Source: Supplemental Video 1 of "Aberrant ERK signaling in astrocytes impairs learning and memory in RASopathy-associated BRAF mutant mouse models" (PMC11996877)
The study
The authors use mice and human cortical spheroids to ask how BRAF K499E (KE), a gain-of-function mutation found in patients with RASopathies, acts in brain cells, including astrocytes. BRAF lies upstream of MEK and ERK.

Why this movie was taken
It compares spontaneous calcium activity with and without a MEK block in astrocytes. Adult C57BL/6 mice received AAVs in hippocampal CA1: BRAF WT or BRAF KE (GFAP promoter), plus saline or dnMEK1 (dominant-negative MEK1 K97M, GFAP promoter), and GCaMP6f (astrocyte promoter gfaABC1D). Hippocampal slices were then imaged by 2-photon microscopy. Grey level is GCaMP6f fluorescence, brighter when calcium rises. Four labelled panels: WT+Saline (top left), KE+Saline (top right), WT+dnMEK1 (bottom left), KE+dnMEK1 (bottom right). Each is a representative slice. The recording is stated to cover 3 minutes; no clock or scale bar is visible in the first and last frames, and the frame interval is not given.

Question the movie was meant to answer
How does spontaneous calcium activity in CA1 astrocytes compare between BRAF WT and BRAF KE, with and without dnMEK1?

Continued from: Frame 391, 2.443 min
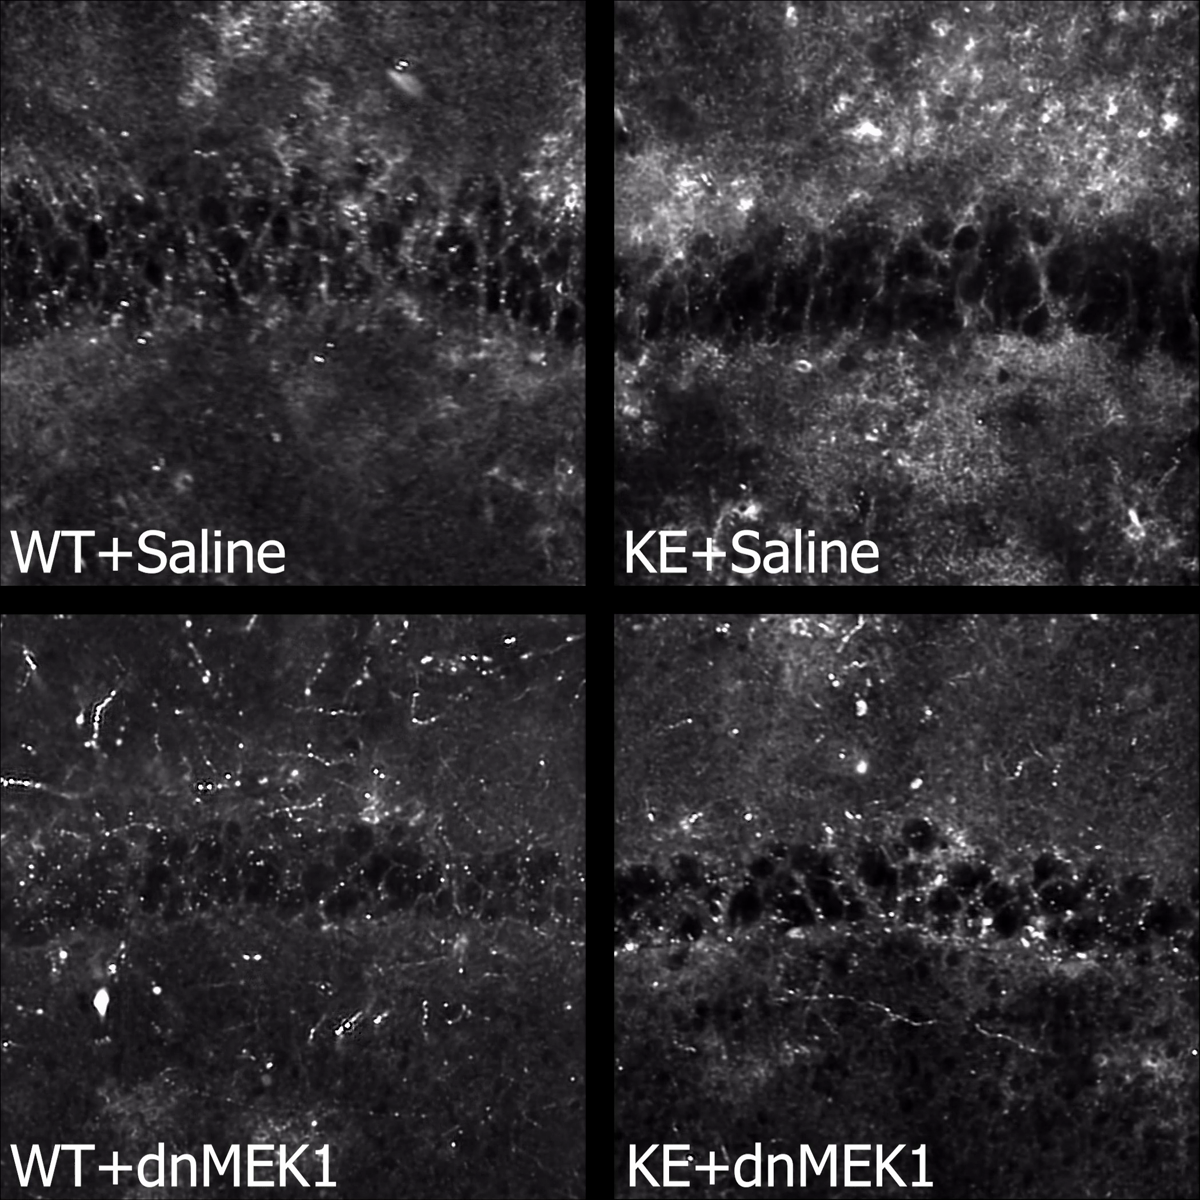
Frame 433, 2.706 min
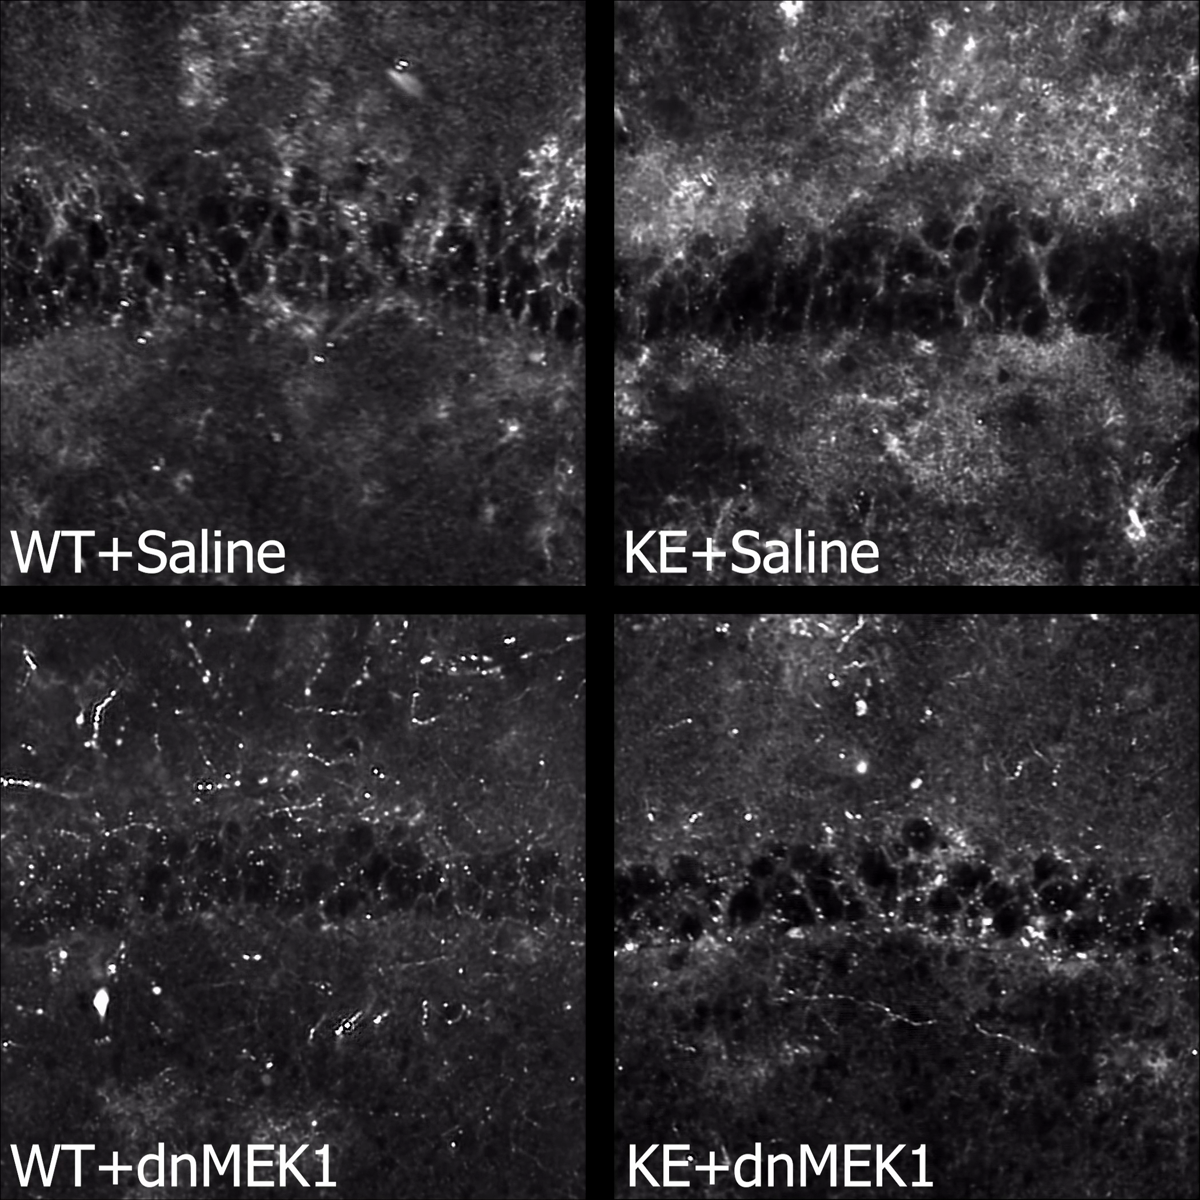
KE+Saline astrocytes complete one cycle at the deep ring-centred site and start the next. Calcium there drains within about three to five seconds, stays near background briefly, then returns in the core and radiating branches, remaining bright at the end. The last two rises are only about 18 seconds apart, so the cycle is recurrent but variable, probably reflecting differences in store refilling or IP3 supply. Within the speckled patch, a short process rises midway and stays up, while the small ring beside the neurons and the opposite compact site fade.

WT+Saline astrocytes become more active: a border cluster strengthens, processes across and along the layer brighten, and a deep site rises, again showing overlap with KE activity.

In WT+dnMEK1, the branched cluster largely clears, and a process between neurons brightens strongly for several seconds, then fades. In KE+dnMEK1, the small star-like patch beside the layer dims, ending its slow transient, and the edge patch begins to rise again, so suppression is strong rather than complete.

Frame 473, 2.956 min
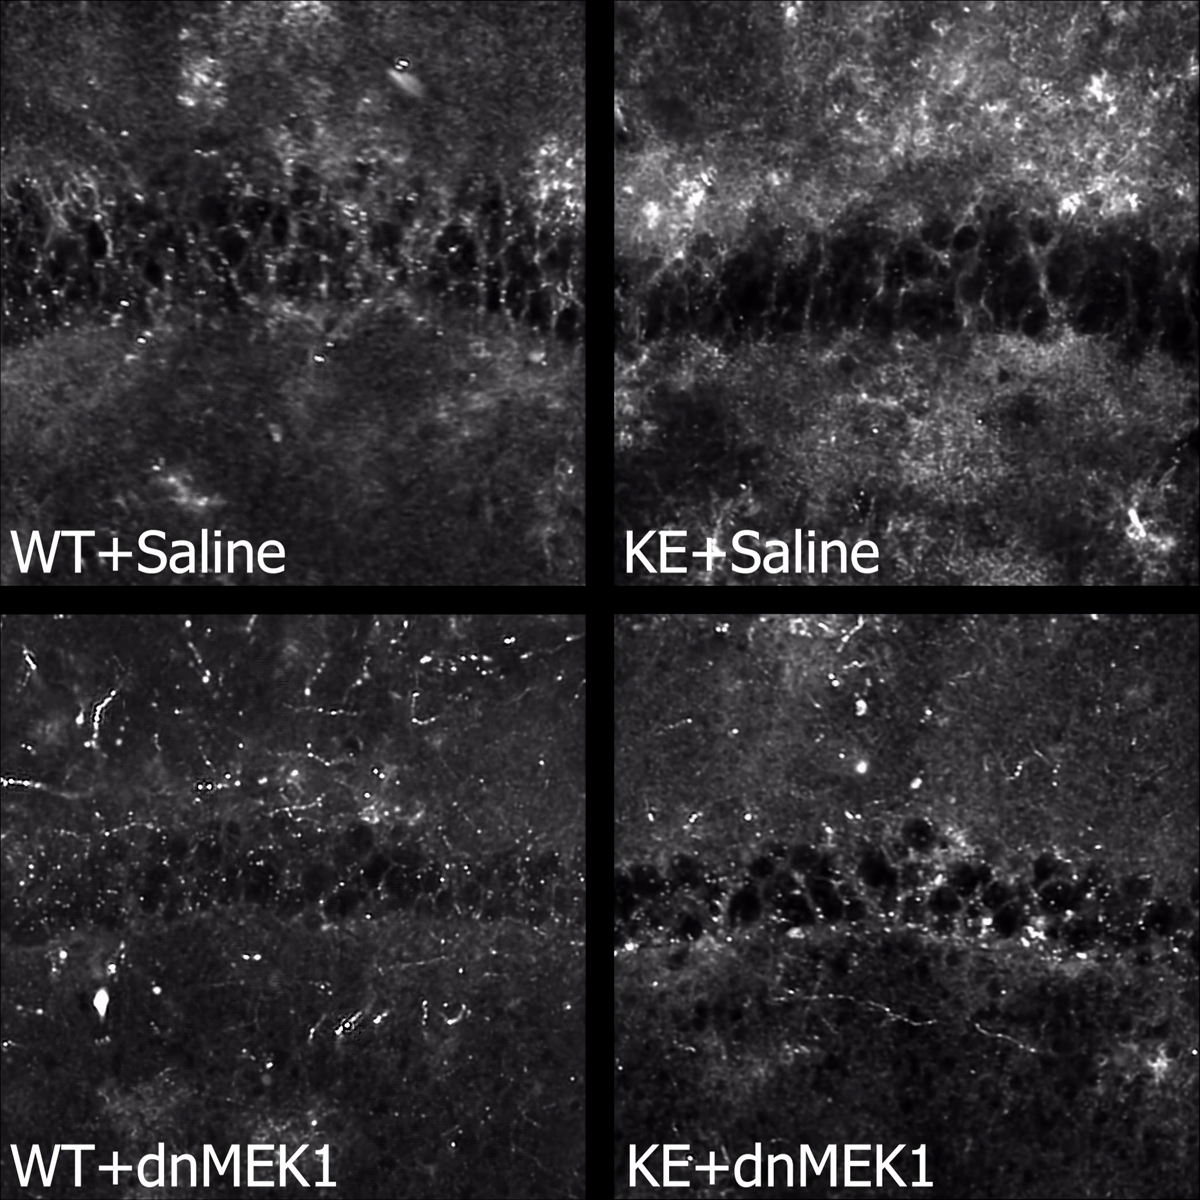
KE+Saline astrocytes end the recording still cycling. The deep ring-centred site drains slowly over about ten seconds without quite emptying, then flares again in its core and radiating branches within the last few seconds, about 18 seconds after its previous rise. This recurrence still fits local store release and refilling. The other branched site deep on that side also has a strong transient, rising and largely clearing while the ring is low, so the two keep separate clocks. Meanwhile, the short process in the speckled patch fades, and separate clusters across the pyramidal layer brighten, both beside the neurons and deeper in the neuropil, without a connecting front.

WT+Saline astrocytes brighten processes along the layer's border for several seconds before calcium falls. The opposite border cluster dims, and a deep neuropil cluster rises abruptly at the end.

WT+dnMEK1 astrocytes brighten at several sites late on, including the branched patch beside the neurons and patches deep in the neuropil. KE+dnMEK1 brightens the branched patch deep at the slice's edge, the same one that fired before. Overall, both dnMEK1 slices are much quieter than the saline ones, which fits MEK supporting this activity, but WT overlap, uneven expression and one slice per group prevent firm ranking.

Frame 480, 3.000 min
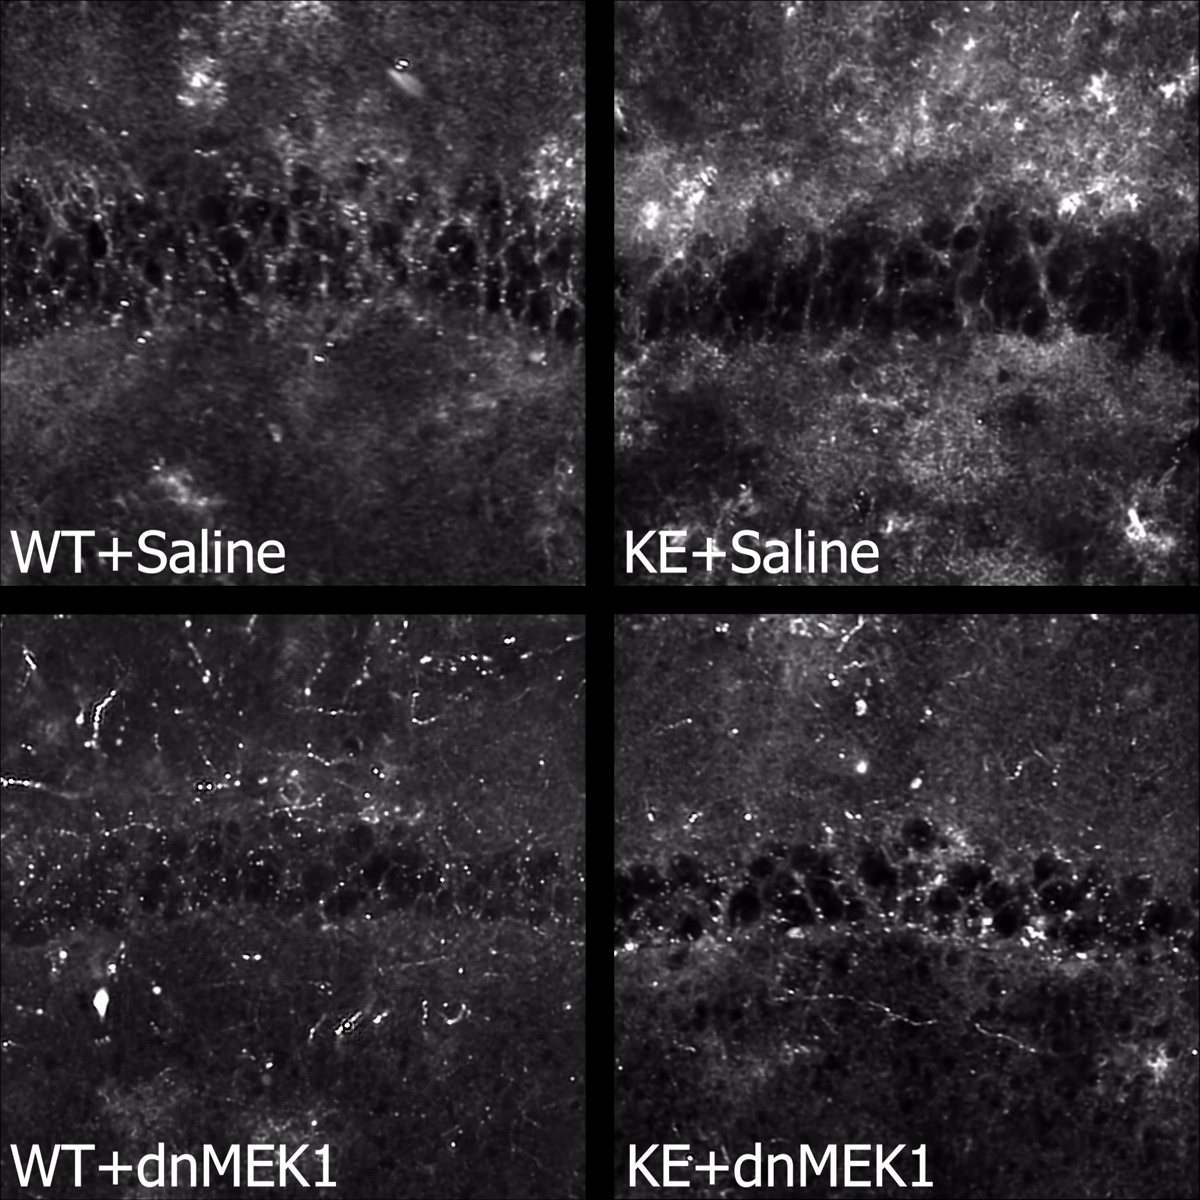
KE+Saline astrocytes hold calcium high at the deep ring-centred site through these last 2.6 seconds. Its core and radiating branches stay bright, so the recording stops before this cycle clears, and its duration cannot be measured. Other domains follow their own timing: a cluster on the same side of the pyramidal layer dims while a small site at the slice's edge, across the layer, brightens slightly. The clusters beside the neurons stay raised.

WT+Saline astrocytes lose a little more signal in the process bordering the layer, finishing its slow transient, while the deep neuropil cluster that rose late remains high.

In WT+dnMEK1, a small ring-like process near the neurons rises sharply within about two seconds, another brief residual event; the same process flickered earlier in the movie. KE+dnMEK1 keeps its edge patch raised, which supports a sustained transient over flicker. Astrocytes expressing dnMEK1 therefore remain able to signal but do so far less often, with either BRAF. One slice per group cannot establish the size of that effect.

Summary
CA1 astrocytes raise calcium in small domains of their branched territories, probably through IP3-driven ER release and membrane entry, then clear it within seconds. KE+Saline astrocytes keep switching active sites throughout. Domains beside the pyramidal layer fire at 0.15-0.9 min, a multi-site round comes at 1.8-2.1 min, and a deep ring-centred site fires nine times from about 0.2 min, 18-26 seconds apart; it is still bright at 3.00 min. A second deep branched site repeats about every 12-13 seconds for most of the first two minutes. No wave crosses the slice. WT+Saline astrocytes are active too: a layer-border process is bright until about 0.2 min and fires again several times, an opposite-border cluster peaks near 0.4, 1.1, 1.8 and 2.3 min, and separate deep clusters rise at 2.2-2.4 and 2.9-3.0 min. WT+dnMEK1 astrocytes fire sparsely from the start, mainly in a patch beside the neurons (0.2, 1.1, 1.3, 2.1-2.6 min) and a deep patch. KE+dnMEK1 is quieter but not silent: a patch at the slice's edge fires from about 1.3 min and again late, and one beside the layer is raised from about 1.8 to 2.6 min.

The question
Partly. KE+Saline and WT+Saline produce about the same number of local transients (roughly 775 site-events each with the same detection rule). KE events reach larger peaks (top tenth above about 100% of baseline, against 80%) and cover slightly more area and time (about 5% against 4%), but that small edge disappears when change is scaled to local baseline. Transients last about nine seconds in both, so nothing here points to slower clearance. The movie thus shows larger KE events, not clearly more frequent ones. The dnMEK1 effect is much stronger: about 260 site-events in WT+dnMEK1 and 50-60 in KE+dnMEK1. This is consistent with MEK supporting the extra KE activity, but because WT falls too, a general effect on astrocytes, or lower sensor expression, remains possible. With one slice per group and uncertain display scaling, the movie cannot establish size or significance. Two companion recordings from the study show the same direction: more activity with KE, and less with dnMEK1 where it was tested.

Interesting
1. The ring-centred KE site repeats irregularly at one fixed place. Its thick stem rises before the ring by up to about three seconds in five of nine cycles, together with it in the rest of those I could time closely, and never after it by more than a frame. This could be a store-refilling cycle that spreads from a process into the soma, as described in hippocampal astrocytes of awake mice (PMC11089000), or activity in a vascular endfoot. I am confident of recurrence, less of identity. Test with a vessel dye, IP3R2 knockout and SERCA block.

2. Neighbouring KE domains beside the layer fire close together in time, but in no fixed order. The far patch followed two different nearer spots at 0.3 and 0.5 min, then fired without one at 0.7 min and stayed silent when the near domains fired at 2.0-2.3 min. Separate excitable domains fit better than a fixed relay, though occasional spread or shared synaptic input is possible. My confidence is moderate. Test with sparse labelling, faster imaging, tetrodotoxin and local IP3 uncaging.

3. Beaded, axon-like fibres are conspicuous in both dnMEK1 slices but not the saline ones, and the companion dnMEK1 slices show them too. They could be neurons expressing the sensor, since gfaABC1D vectors can leak into neurons (PMC10654773), or a labelling or display difference; they could also mask or dilute astrocyte readings. I am confident of the difference, unsure of its cause. Test by co-staining GCaMP with astrocyte and axon markers, matching vector dose, and using an inactive MEK1 control vector.

